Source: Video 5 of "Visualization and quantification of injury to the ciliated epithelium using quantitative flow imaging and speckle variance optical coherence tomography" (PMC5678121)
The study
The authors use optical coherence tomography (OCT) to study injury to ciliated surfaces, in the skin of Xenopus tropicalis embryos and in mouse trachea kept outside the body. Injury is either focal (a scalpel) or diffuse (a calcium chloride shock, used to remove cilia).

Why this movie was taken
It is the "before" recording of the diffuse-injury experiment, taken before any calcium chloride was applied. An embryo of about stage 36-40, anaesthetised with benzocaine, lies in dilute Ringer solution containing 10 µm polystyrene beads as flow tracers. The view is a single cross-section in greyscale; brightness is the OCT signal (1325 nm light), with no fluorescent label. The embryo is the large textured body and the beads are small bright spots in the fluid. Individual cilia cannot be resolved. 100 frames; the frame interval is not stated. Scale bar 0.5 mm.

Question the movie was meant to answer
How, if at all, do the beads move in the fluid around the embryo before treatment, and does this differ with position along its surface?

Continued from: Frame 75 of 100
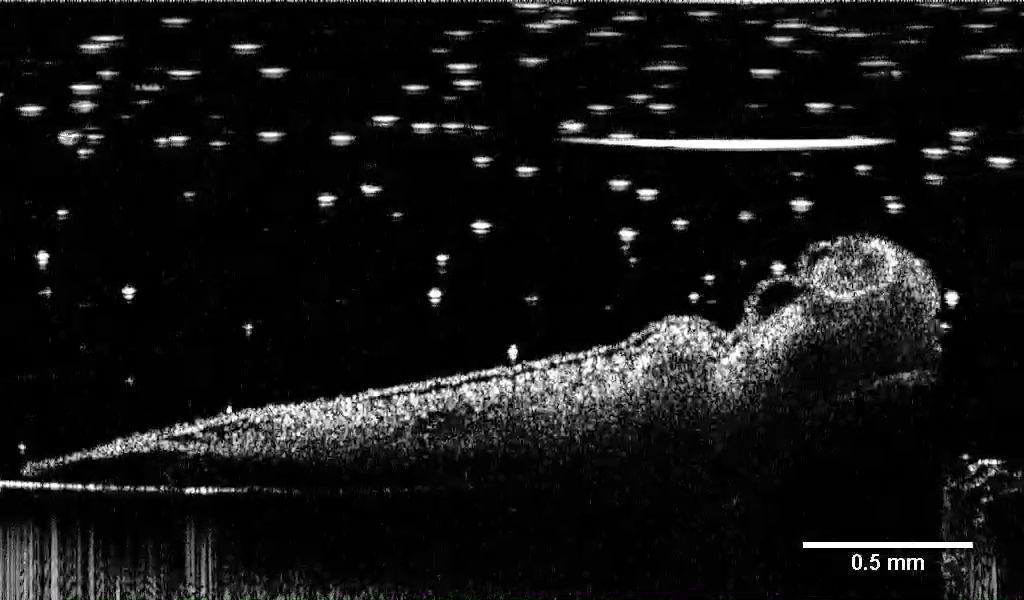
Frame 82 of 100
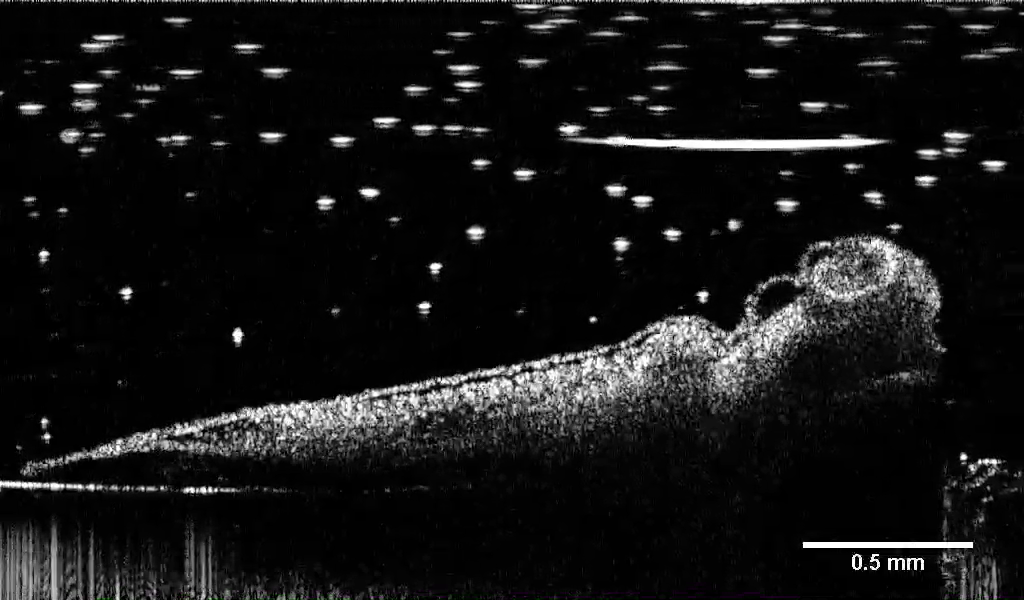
The ciliated skin keeps pumping while the body stays still, and beads advance in fairly even steps, so this interval shows no sign of changing ciliary drive. Just above the front of the eye, two beads move back about 50 µm, and one within about 45 µm of the skin covers over 40 µm in only four frames; farther back, one covers about 40 µm, and one higher up about 20-25 µm. Behind the eye, another sinks about 50 µm but moves only about 20 µm tailward as replacement inflow continues.

About 0.2 mm off the skin, a mid-trunk bead travels about 45 µm and one over the front of the tail about 40 µm; nearer the tip, at about 0.4 mm, a bead covers less than 10 µm, and one about 50 µm off the tip only about 10 µm. Cilia-driven flow is thus nearly as strong over the front of the tail as over the trunk and falls off toward the tip. However, two beads appear abruptly above the tip, so out-of-plane flow is more plausible there than I suggested at frame 69. The bead arriving at the mid-trunk skin moves about 40 µm in four frames, no slower than fluid above it, then vanishes, again without lasting mucus capture.

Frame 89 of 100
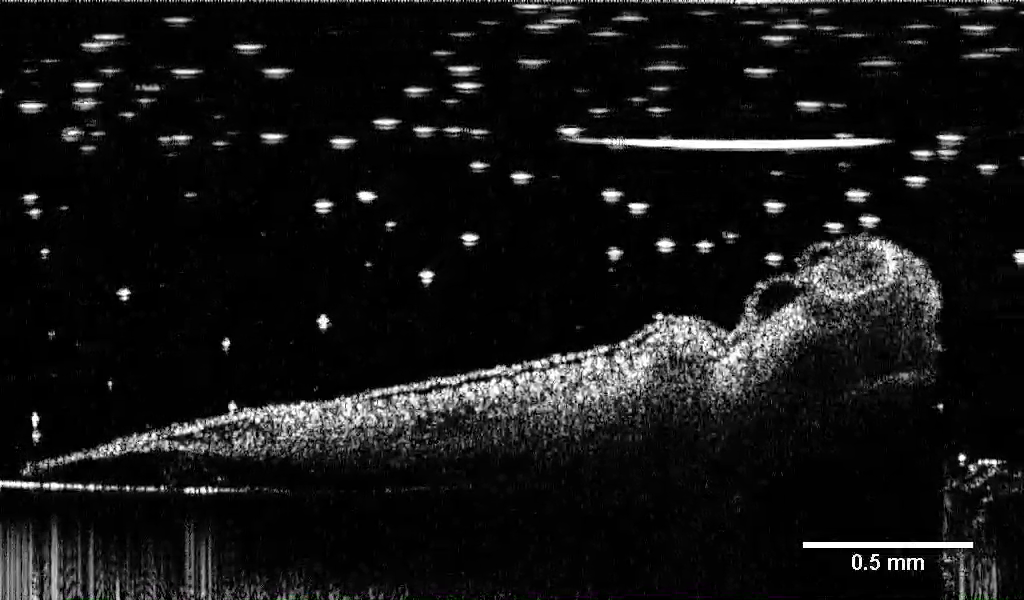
The ciliated skin keeps pumping steadily while the body stays still, and near-skin flow on the tail is as fast as anywhere in view. A bead arriving at the tail skin slides nearly 70 µm tailward and down in five frames before fading, faster than beads about 0.2 mm off the skin over the rear trunk and the front of the tail, which each travel about 45 µm in seven. Nearer the tip, two beads roughly 0.1 mm off the skin move tailward by about 30 µm. The trunk-tail contrast remains clear at about 0.4 mm (roughly 23 versus 6 µm). Cilia-driven flow therefore extends along the tail, weakening only toward its tip, but draws in less fluid from far above it.

Over the front of the eye, a bead close to the skin moves about 80 µm, against about 60 µm for one higher, again pointing to a surface source. Behind the eye, one bead fades above the bulge with hardly any in-plane travel while others come into view, consistent with cross-plane flow.

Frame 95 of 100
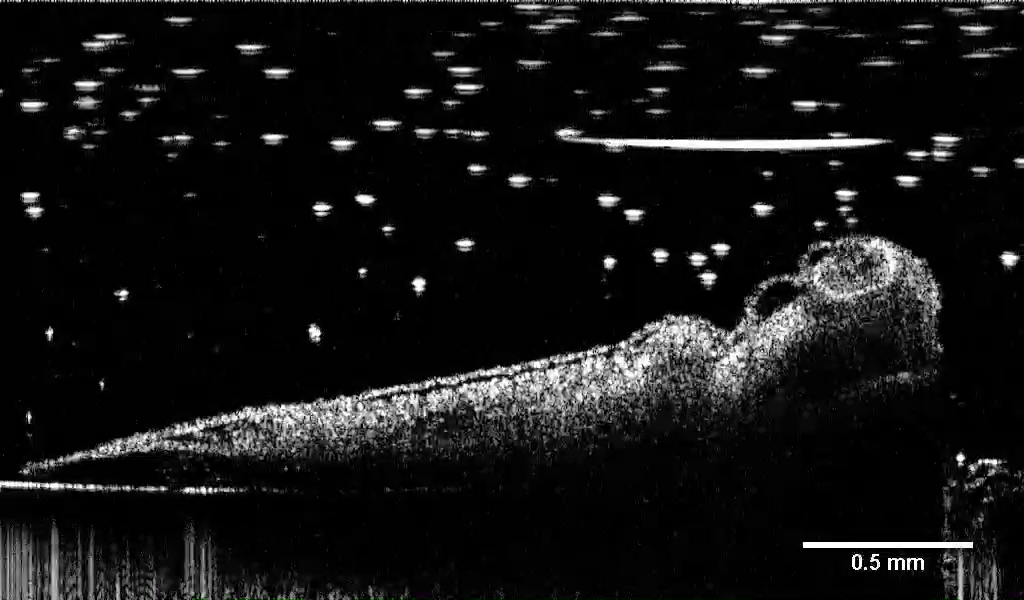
The ciliated skin keeps pumping while the body stays still, and beads next to the rear trunk and front of the tail again outpace those above. Two beads at or within about 30 µm of the skin there, one in each region, slide tailward by roughly 45-50 µm in about four frames before vanishing, whereas a bead about 0.2 mm off the trunk needs all six frames to cover about 45 µm, more of it downward than tailward. Fluid next to the epithelium is therefore faster than fluid above it, as aligned cilia would produce. On the trunk bulge, another skin bead moves only about 25 µm before disappearing.

Behind the eye, beads sink about 30-40 µm and move tailward 15-25 µm. One fades above the cavity almost in place while another brightens farther back, again indicating inflow combined with cross-plane flow. High above the tail, fluid still barely moves.

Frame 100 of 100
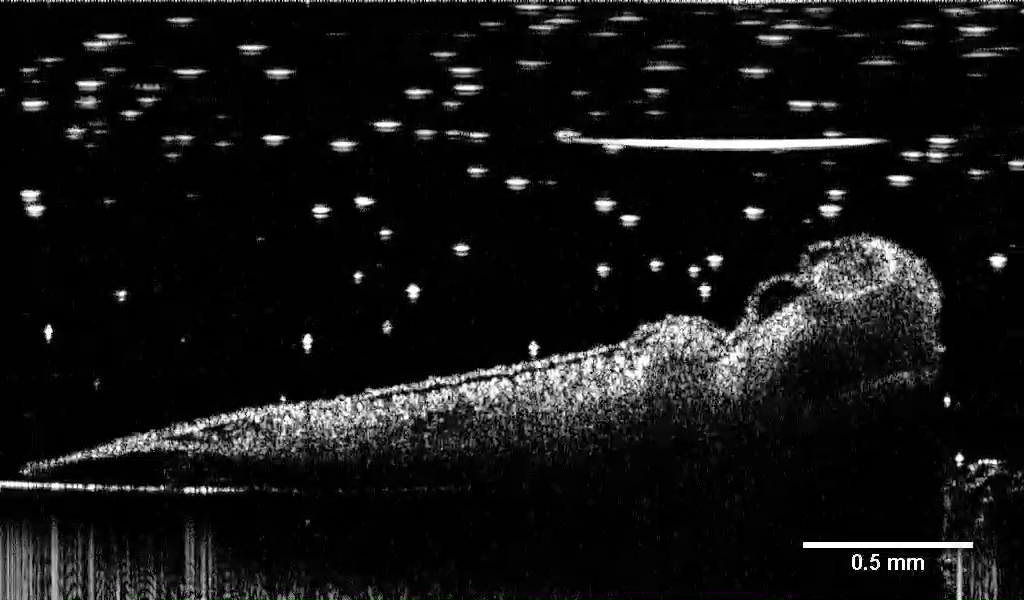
The ciliated skin ends this baseline recording still pumping steadily, with no sign of failing drive. At the front of the tail, a bead touching the skin slides about 44 µm tailward in four frames, while one about 0.17 mm above it covers about 34 µm in five, again pointing to a surface source. A bead that comes into view roughly 45 µm off the mid-trunk moves only about 28 µm in four frames, so near-skin flow is not consistently slower at the front of the tail than on the trunk. The weak zone is nearer the tip: a bead 0.2 mm above it moves about 12 µm, and one at 0.4 mm barely moves.

Behind the eye, beads still sink 30-40 µm while moving 5-20 µm tailward, and fluid high above the tail creeps headward by about 6 µm. Together these fit inflow, surface sweep and slow return. Cilia remain the inferred motor, since they are unresolved; losing this pattern after deciliation would test that.

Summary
The embryo's skin appears to work as a pump: aligned multiciliated cells probably drag fluid from head to tail, and fluid from above replaces it. Cilia were unresolved, so beads reported this indirectly. The body stayed still throughout, which excludes swimming. By frame 8, beads ahead of the snout and near the skin were moving tailward, while most high beads barely shifted. By frames 16-23 the current looked like a loop, descending over the trunk, running tailward, rising beyond the tail tip and returning slowly headward above the tail. Between frames 49 and 57, beads ahead of the eye and on the tail moved fastest at the skin, as expected if the surface drives the flow; the rear trunk showed the same at frames 69-75 and 89-95. Behind the eye, beads sank and probably crossed the imaging plane, especially in frames 63-82. At matched positions the pace stayed within about 5% from start to end. Doubled steps at frames 1-2, 20-21, 65-66 and 72-73, and a fourfold one at 40-41, affected moving beads in every region and were probably uneven frame spacing.

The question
The movie answers most of it. Beads clearly moved before treatment, generally head to tail near the skin, and movement differed with position. Within about 60 µm of the skin, typical moving beads covered about 9 µm per ordinary frame over the snout and eye, 9-11 µm along the trunk and 11 µm on the front of the tail, but only about 4 µm along the last 0.2 mm of the tail. At 0.3-0.4 mm, trunk fluid still moved about 4 µm per frame, mostly as inflow, against about 1 µm over the tail. Flow behind the eye was downward and partly cross-plane. From frame 1 to 100, a bead initially about 0.55 mm above the trunk travelled roughly 280 µm, while one about 0.45 mm above the tail travelled roughly 115 µm. Cross-plane motion and unstated timing prevent true speeds, and ciliary beating itself was not shown. In the paper's matching movie after calcium chloride, beads about 0.15-0.3 mm above the trunk moved only about 5-12 µm in 100 frames, supporting cilia as the motor; a slow tailward drift of about 75-110 µm remained above the head. That comparison assumes similar frame intervals.

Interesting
First, a slow recirculation sits above the tail. Several high beads crept headward by about 55-70 µm over the movie, while beads below went tailward. After calcium chloride, beads high above the tail showed no such headward drift (they stayed put or slid up to about 10 µm tailward) and sank about 15 µm. The return flow therefore probably depends on cilia rather than convection, and could bring used fluid back to the embryo, affecting exchange. I am confident of the motion and moderately confident of its cause; a larger dish would test the role of the walls.

Second, fluid descends behind the eye toward the groove. This could bring fresh fluid or particles to the skin there, or simply reflect head shape. I am moderately confident of inflow; volumetric tracking, paired with multiciliated-cell maps and flow models, could distinguish these.

Third, beads reaching the trunk and tail skin slid at full speed and vanished without lasting capture, whereas after calcium chloride several bead-like bright spots stayed fixed on the skin. Beating cilia may therefore keep particles from settling on the skin, although the treatment could also have altered mucus or stickiness. Confidence is low because tracks are short; labelled mucus and beads of different size and coating, imaged in three dimensions, would test this.

